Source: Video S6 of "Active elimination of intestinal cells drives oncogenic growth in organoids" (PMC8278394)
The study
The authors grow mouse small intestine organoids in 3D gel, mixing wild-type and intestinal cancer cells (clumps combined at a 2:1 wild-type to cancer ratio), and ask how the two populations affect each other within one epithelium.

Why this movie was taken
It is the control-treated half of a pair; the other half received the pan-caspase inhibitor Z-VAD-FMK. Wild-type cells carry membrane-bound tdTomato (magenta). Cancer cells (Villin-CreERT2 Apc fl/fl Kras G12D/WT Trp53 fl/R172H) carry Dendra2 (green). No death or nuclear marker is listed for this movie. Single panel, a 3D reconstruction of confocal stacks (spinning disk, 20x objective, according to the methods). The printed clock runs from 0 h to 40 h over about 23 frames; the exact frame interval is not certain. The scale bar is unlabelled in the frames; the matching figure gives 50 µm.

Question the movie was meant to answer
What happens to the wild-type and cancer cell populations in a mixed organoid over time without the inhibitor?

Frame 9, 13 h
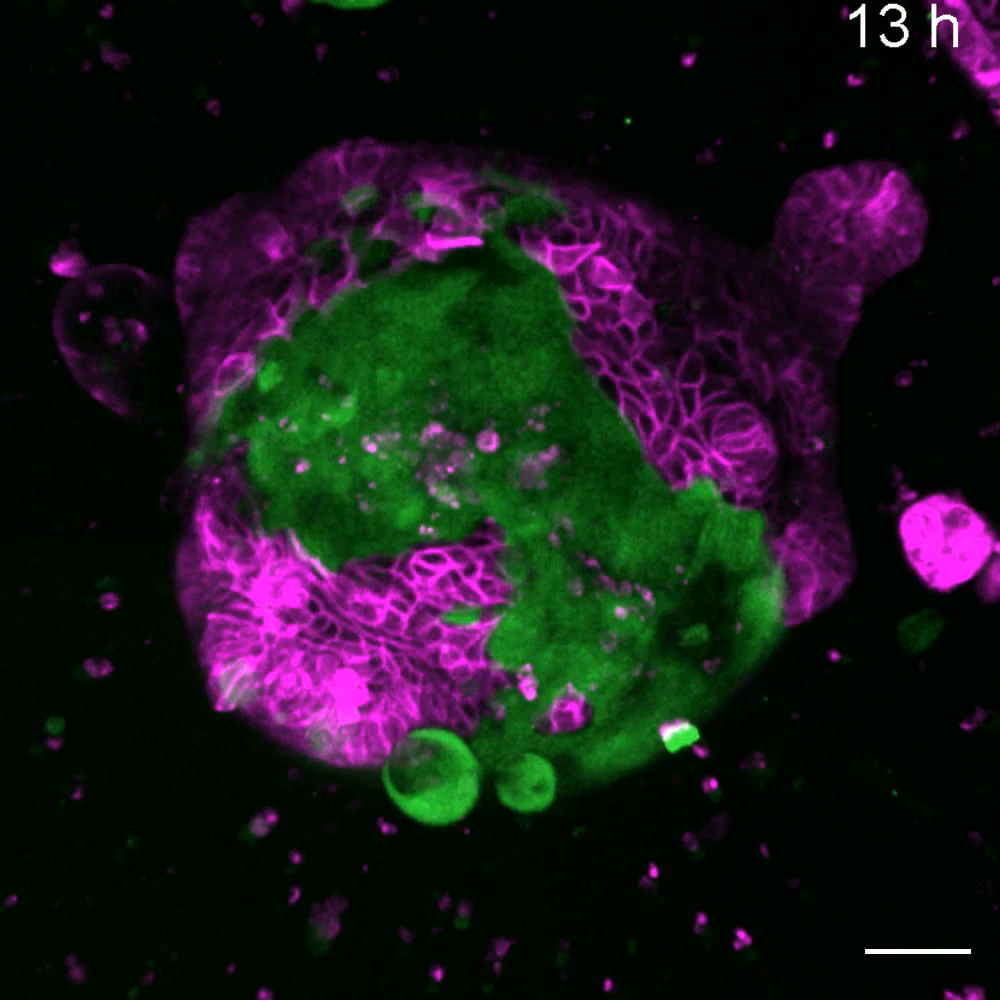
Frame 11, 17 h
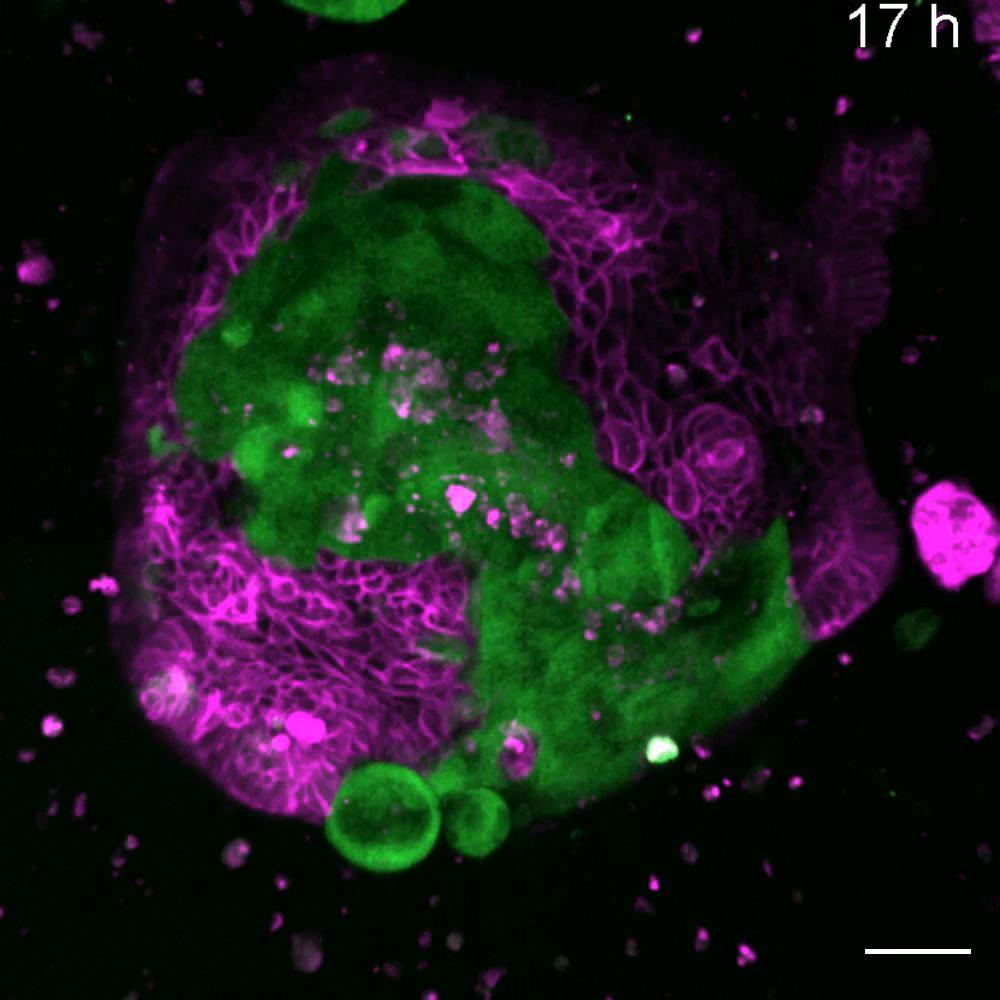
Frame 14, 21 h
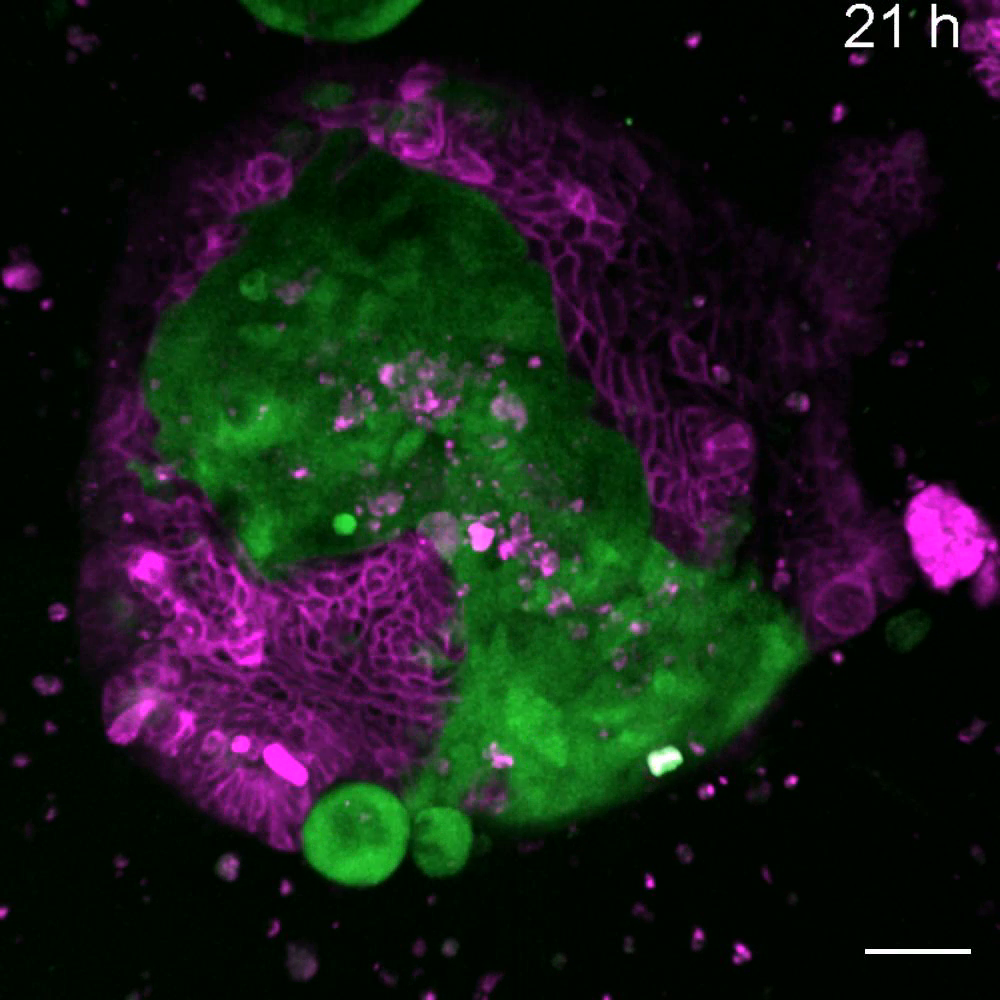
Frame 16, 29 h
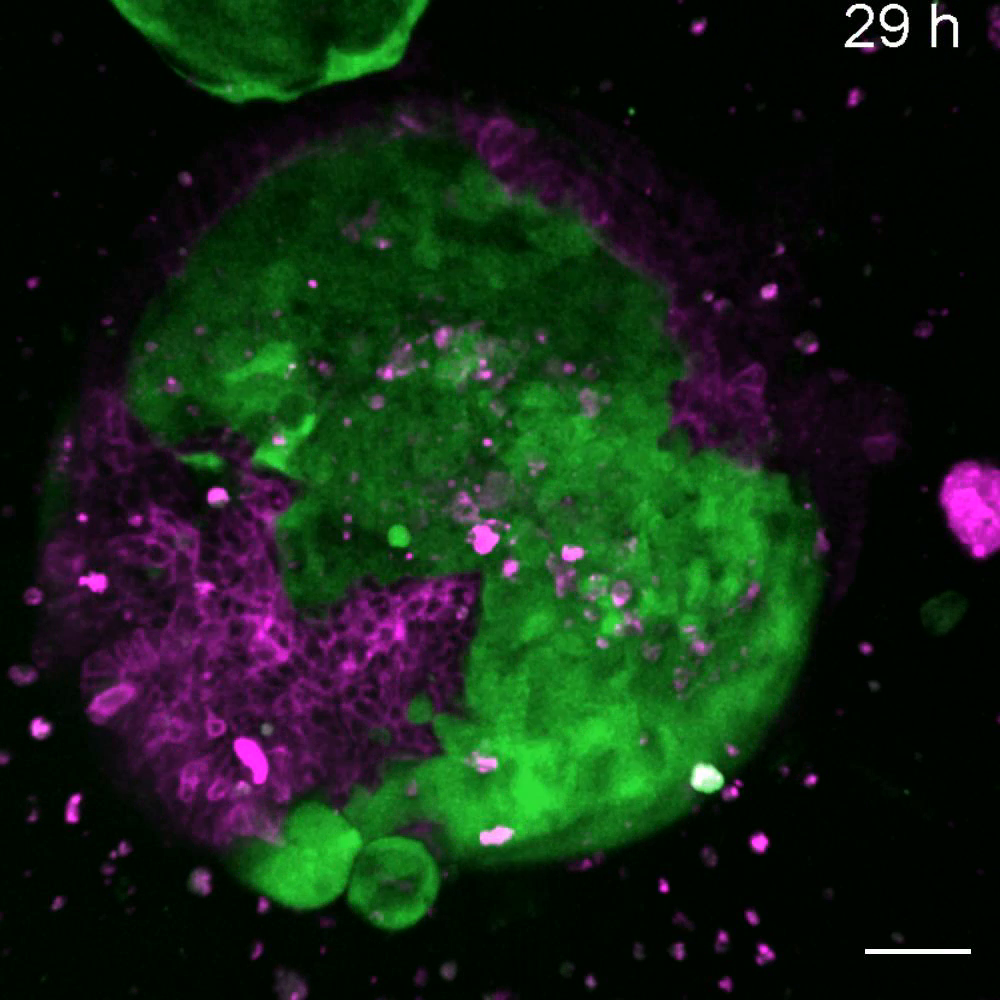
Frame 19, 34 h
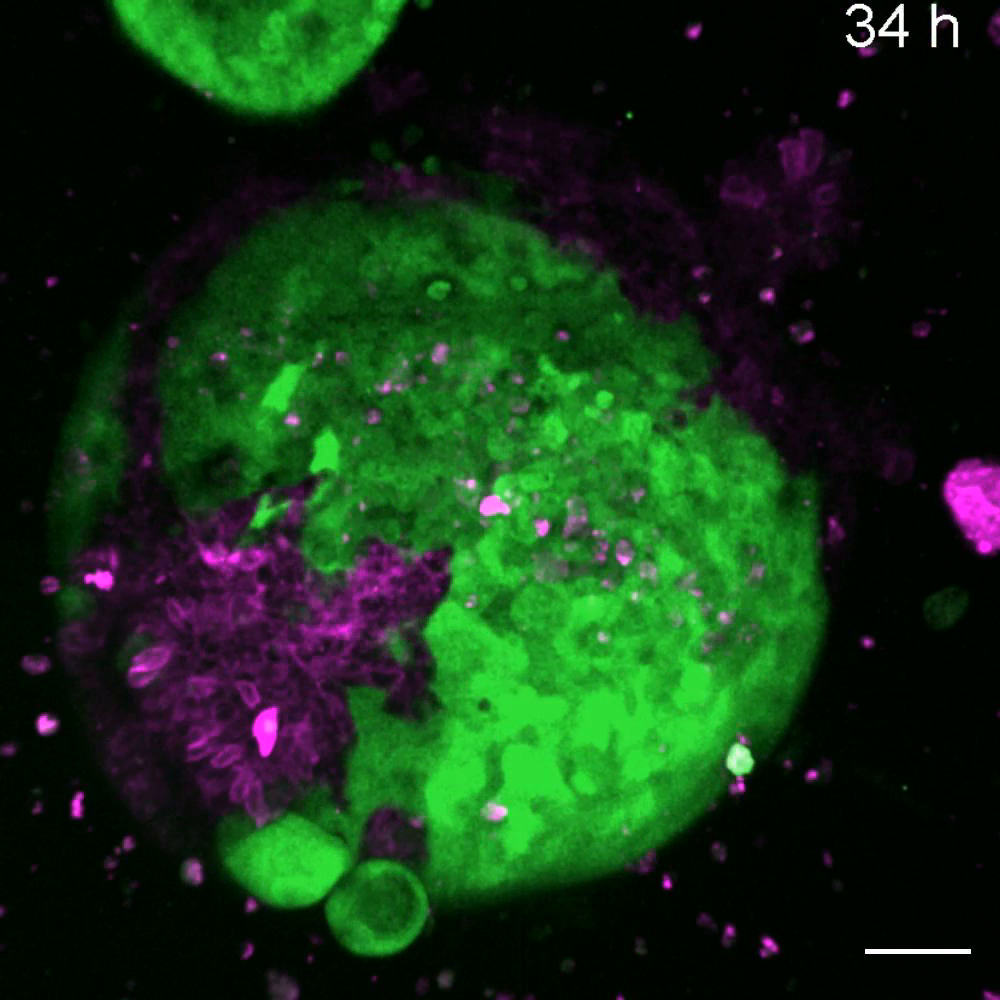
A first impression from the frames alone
Wild-type debris keeps a fixed chain-like pattern for about 10 h, along the path the wild-type tongue used to occupy. Frames: from 19 to 30 h the tdTomato bodies beyond the wild-type corner keep much the same order and spacing (large body nearest the corner, then a diagonal string of smaller ones), while the border beside them reshapes. Knowledge: free luminal debris would be expected to drift or tumble, especially in an inflating lumen. Inference: the bodies may be stuck to the apical surface, embedded in mucus, or held within or under the cancer sheet. They would then record where wild-type cells left the wall, and debris position would be better evidence of loss at the boundary than total debris amount, which did not surge. Settled debris in a groove is the main alternative.

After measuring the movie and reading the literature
Dead-cell debris string persists, but not as footprint
A string of wild-type cell debris keeps its order for about 11 hours in one mixed organoid, but it stretches, comes and goes with the imaging position, and its largest piece was probably already in the organoid's cavity hours before the wild-type tongue withdrew, so it cannot be read as a trail of where those cells were lost.

What could not be tested comes first. No z-stack is available, so whether the bodies float above, stick to, or sit inside the cancer sheet is unknown. Back-tracing succeeded for few of them.

In this single organoid the cancer sheet expands while a wild-type patch shrinks to a corner. A diagonal string of tdTomato bodies lies over the cancer sheet beyond that corner. The first reader read it as a fixed record of the vanished wild-type tongue.

The string is real. Six of six bodies picked by eye keep their order in five of five frames, 19 to 30 h; automatic matching supports this only weakly. "Fixed" is too strong: one gap grew from 65 to 113 px between 24 and 29 h and the whole string lengthened by 28%, while two local pairs stayed steadier.

The string also comes and goes. Most of it is missing at frames 12, 18 and 20, and in three of three cases the field jumped by about 14 px in that frame. A change in imaged depth would explain this, but external bodies did not clearly dim at frame 12, so that remains inference. Because its left half appears at 17 h together with another jump, that appearance is not evidence of a burst of cell loss.

The main evidence against a footprint is earlier. In three of three frames at 1-4 h a body with the lead body's shape, saturation and size lies over the cancer sheet, clear of the intact tongue. Of eight chain bodies tested, this one matches well, a second matches in two frames, a third in one, and five are not traced. That test recovered only two of seven bodies clearly in its positive control, so failures say little. The lead body is also unidentified from 8 to 14 h. I therefore claim an earlier origin for the lead body, probably one neighbour, and not for the whole chain. Debris was also beside the tongue tip from the start, but fresh shedding into the right-hand string is open.

Two of two other untreated mixed movies show wild-type debris persisting in groups; in Video S5's section it stands clear of the wall inside the lumen. Persistence alone thus does not show attachment.

The paper reports wild-type extrusion into the lumen and shows such bodies in Figures 1D'', 2D and 2G without discussing their arrangement; Figures S1 and S4 add nothing on it. The authors' protocol notes lumens filling with apoptotic cells. The finding is ordinary, and debris position should not be used here to map where wild-type cells were lost.

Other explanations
1. Debris shed by the retreating tongue and left in place (first reader). For: the right-hand string lay at the tongue's tip at 6-8 h and stayed to its right; its bodies (tip, ring, u) are not matched to earlier frames, so fresh shedding there is open. Against: debris was already beside the tip at 0-4 h; L, and probably e, lay off the tongue earlier. About 25% for some of the right-hand string, under 5% for the whole chain.
2. Held within or under the cancer sheet. For: steady local pairs. Against: dropout with field jumps; b-e nearly doubles while e-Y does not. Sheet motion could not be measured (green texture NCC 0.17-0.47), so co-motion is untested. About 10%.
3. Held by mucus or the apical surface. Consistent with groups moving together; no marker; not separable here from settling, and counted inside the preferred account.
4. Debris outside the organoid in gel. Against: it moves relative to static external bodies. About 3%.

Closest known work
Nearest, PMC8278394 (source, opened): wild-type extrusion into the lumen with images of retained debris; left as new is only that debris order persists while spacing drifts, a detail of one movie.
PMC8666359 (authors' protocol, opened): says to passage when the lumen fills with apoptotic cells; same retention, no pattern.
PMC9388485 (opened): light-sheet tracking of nuclei that end inside the organoid lumen; no competition.
PMC5158079 (opened): extruded apoptotic cells on an epithelial monolayer are engulfed by neighbours; bears on rival 2, but 2D and with bacteria.
PMC10837083 (abstract only): neonatal gut epithelium engulfs infected enterocytes; a lead for rival 2.

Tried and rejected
Constellation matching: margins over nulls are small for several pairs and nil for 19->23; order therefore rests on visual tracking plus centroids. A check gave no output. Automatic template tracking of nine bodies merged tracks and was dropped except for L. Green-texture motion: correlations too low. External bodies as a depth gauge: the uncorrected version was confounded by stage shift; corrected, no clear dimming at frame 12, which goes against a simple depth change. White-object area hit static overlay graphics, void. Back-tracing seven other chain bodies: supports e and partly b, fails for five (scattered single hits: loop in frame 4, Y in frame 5, each at large or inconsistent offset), with poor positive-control sensitivity; this removed my earlier claim that most of the chain predates the retreat.

